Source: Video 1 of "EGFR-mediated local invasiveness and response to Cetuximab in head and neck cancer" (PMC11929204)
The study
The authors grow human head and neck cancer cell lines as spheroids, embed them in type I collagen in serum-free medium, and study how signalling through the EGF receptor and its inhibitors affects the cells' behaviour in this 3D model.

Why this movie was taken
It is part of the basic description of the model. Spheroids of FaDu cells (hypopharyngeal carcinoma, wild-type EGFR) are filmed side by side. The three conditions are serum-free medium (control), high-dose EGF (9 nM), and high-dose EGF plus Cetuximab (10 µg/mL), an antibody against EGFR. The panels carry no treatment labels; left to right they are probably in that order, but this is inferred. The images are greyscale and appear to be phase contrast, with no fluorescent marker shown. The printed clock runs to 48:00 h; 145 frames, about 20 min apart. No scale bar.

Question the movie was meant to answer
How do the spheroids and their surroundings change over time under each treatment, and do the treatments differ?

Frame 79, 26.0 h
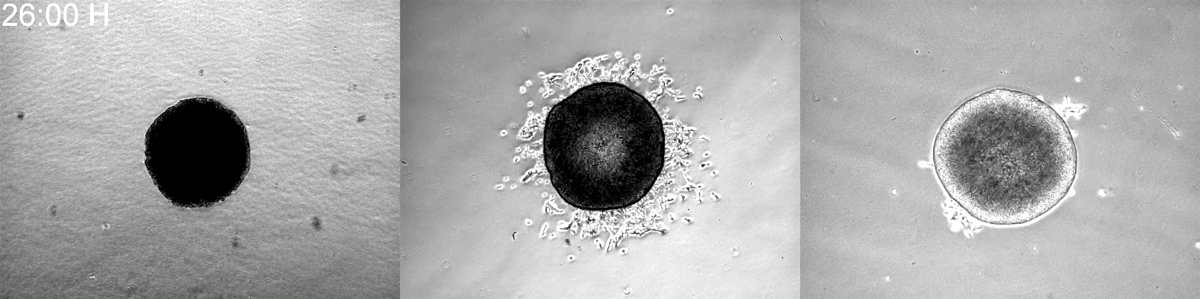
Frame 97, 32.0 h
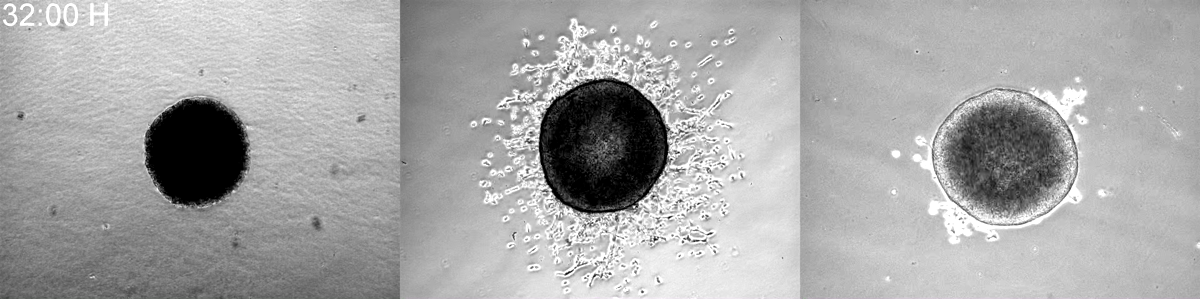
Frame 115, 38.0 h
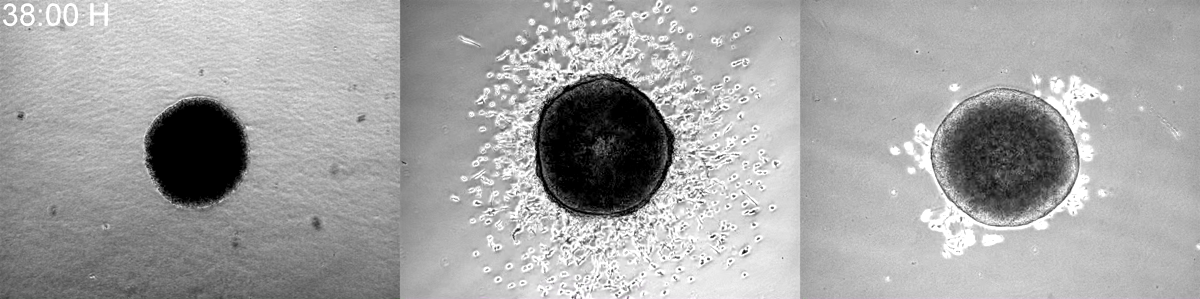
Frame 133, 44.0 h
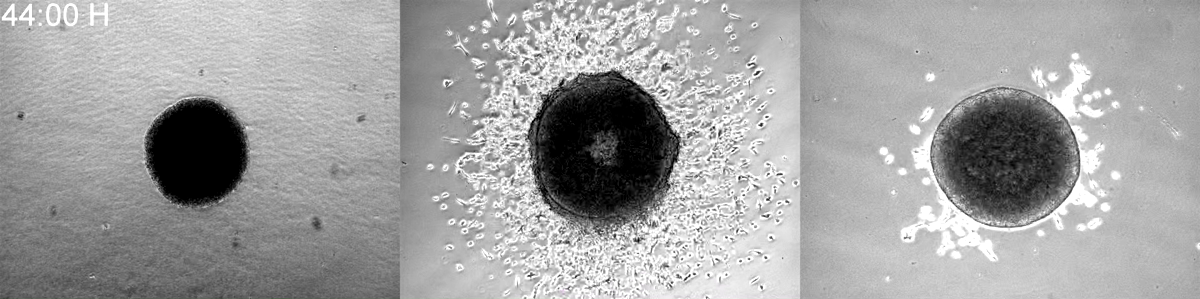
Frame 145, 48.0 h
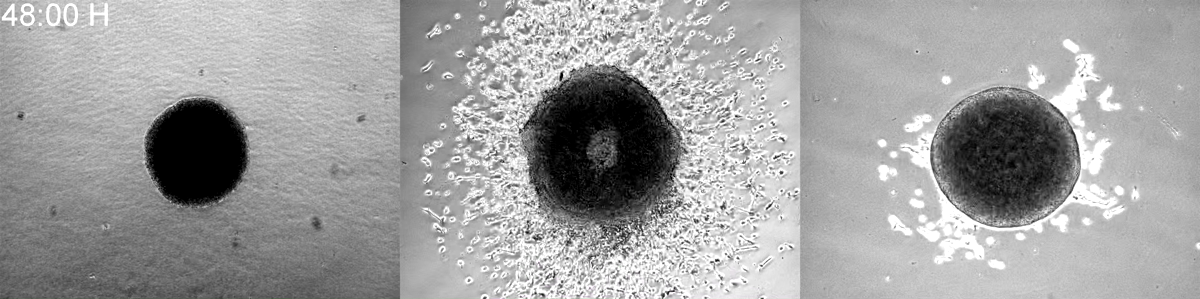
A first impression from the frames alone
A second, outer contour forms around the intact old margin, which cells had crossed for about 20 h without denting it; the old margin then fades last. The frames show emigrants leaving around most of the rim from 17-20 h while the border stays smooth and sharp. From about 36-38 h a second contour with a thin grey band appears outside it, and the inner line survives until about 46 h. Losing many single surface cells should leave gaps or roughness. The line may therefore be a cohesive cell layer that reseals after each exit, or a shell of condensed matrix or basement membrane that cells pass through. The outer band could be a whole layer lifting off as a sheet or escaped cells piling up outside the shell. The notes explain it only as loosened cells accumulating. The nature of the shell is inference, and a phase edge from the spheroid equator could also persist optically.

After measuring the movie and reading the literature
Inner cells bulge past one tumour ball's edge
In one EGF-treated tumour ball, single cells left for about 16 hours while the edge stayed smooth; fluorescence from cells that began in the centre then filled the rim and, hours later, a band bright with it bulged past the old edge, which faded as a line inside.

The first reader saw a real event, in one spheroid. Three tests its interpretation needs cannot be run: there are no z data, no matrix stain and no second EGF spheroid.

In the EGF panel, cells leave from 17-20 h while the margin stays smooth: roughness is 0.55 px before and 0.59-0.75 px up to 34 h, and the radius does not shrink. The margin is not static, moving outward from about 26 h. From 33-36 h it doubles locally; by 42 h the lines are over 5 px apart at 67% of sharp angles, so the split is incomplete. The outer contour advances 7.5 px from 36 to 46 h, the inner line 3.5 px, and the inner line sinks into texture by 46-48 h.

Another file shows what the band contains. Supplementary Video 2 is this same spheroid with its core labelled by Dendra2. Green stays within about 40 px until 16 h, then spreads to the rim by about 28-32 h. It arrives before the gap opens in 21 of 23 angular bins; the two exceptions coincide with a tracing fault. At all 8 times tested from 32 to 45 h, the steepest green edge lies a median 0.5 px inside the outer contour, while its distance from the inner line grows from 2.5 to 7 px. Green fills the band.

So the outer band is most likely a cell mass rich in former core cells, reaching beyond the old margin. That argues against an empty lifted sheet and, in the sharp sector, against mere pile-up of escaped cells.

Several measurements limit this. Green precedes the rim's advance in only 14 of 24 bins, and local arrival predicts neither advance nor splitting. The Cetuximab spheroid's rim expands without green arrival. Core cells are therefore not shown to cause anything. The inner line keeps the old rim's shape no better than the outer contour. Green is widefield and saturated. Whether the inner line is matrix, a residual cell layer or the optical edge of a thicker body is untested; I favour the optical edge. Drift is checked only to 34 h.

The second contour occurs in 1 of 1 EGF, 0 of 1 control and 0 of 1 Cetuximab spheroids. This fits EGFR dependence but cannot establish it.

The paper reports invading core cells and shows the green ring in Fig. 1C, without describing this sequence in the passages read. The nearest outside work is core-to-edge flow in wetting spheroids; crossing of an added basement membrane is also known. I call it a new case of a known kind.

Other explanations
The first three rivals concern the inner line and can coexist with a cellular band.
1. Optical edge of the thicker body, with cells spreading at another height (about 45%). For: thin grey band, blurred lower-right sector, line fading as the band thickens, shape memory no better than the outer contour by 45 h (0.37 against 0.42). Against: nothing decisive; no z data.
2. Self-made matrix or basement-membrane shell (about 20%). For: smooth lagging line with green on both sides; the paper ties invasion to laminin-332 genes. Against: no stain; the line keeps moving outward and fades.
3. Residual unlabelled outer cell layer, now inside the mass (about 25%). For: smooth edge during emigration. Against: no label; green fills both sides in projection.
4. Escaped cells piling up outside make the band (about 15%). For: dense cloud, mainly lower right, where the band is granular and blurred. Against: in the sharp sector the band begins flush with the rim, has its own dark edge, and its green is continuous with the rim.
5. Empty lifted sheet (under 5%). Against: the band is filled with green.
6. Drift, splice or compression (under 5%). Against: same change in two files, no duplicated frames; but drift is untestable after 34 h.

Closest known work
Nearest, PMC11929204 (source, passages opened): the same spheroid; reports that core cells invade. Left as new: the order (smooth margin during single-cell escape, green at the rim, later second contour) and the match of green edge to the outer contour.
PMC12442610 (passages opened): nearest elsewhere. Spheroids wetting coated substrates show core-to-edge outward flow and an advancing edge. Same: outward flow and cohesive-looking front. Differs: 2D substrates, RAB5A-driven, no prior escape phase of this kind in the passages read.
PMC9498339 (passages opened): cells perforate an added, stained basement membrane around spheroids in collagen. Differs: membrane supplied; no later second contour in the passages read.
PMC10463398 (passages opened): same FaDu, EGF and Cetuximab assay in Matrigel, 72-h endpoints only.
PMC12836854 (passages opened): two-colour FaDu spheroids for radiosensitivity; no core-to-rim migration in the passages read.
PMC11665421, PMC6109049, PMC4791242, PMC10605924 (openings of abstracts only): unjamming, individual-to-collective shifts, surface migration, protrusions through basement membrane.

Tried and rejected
Core-cell arrival as the trigger of rim advance: before it in 14 of 24 bins, after it in 10; rho -0.12. Arrival as predictor of gap onset: rho -0.13. Inner line as a preserved copy of the old rim: shape correlation falls 0.79, 0.71, 0.62, 0.37 (36-45 h), outer 0.79, 0.63, 0.52, 0.42, so not distinctive. Automatic double-line count: EGF 0.01 at 34 h to 0.34 at 42 h, but also 0.34 at 20 h, 0.19 at 26 h and 0.31 at 30 h when one line is seen, so unspecific and not used; 0 in control, at most 0.05 with Cetuximab. A 200-level green threshold sits 2.5-3 px inside the outer contour, though it also leaves the inner line behind (0 to 4 px). The 110-level edge drifts up to 1 px outside it. Before about 36 h the 'inner' trace is the single rim's own dark line or texture, so its early values carry no meaning. Kymographs of a check were mis-centred and redone in a check. Whole-panel registration of the EGF panel fails late.

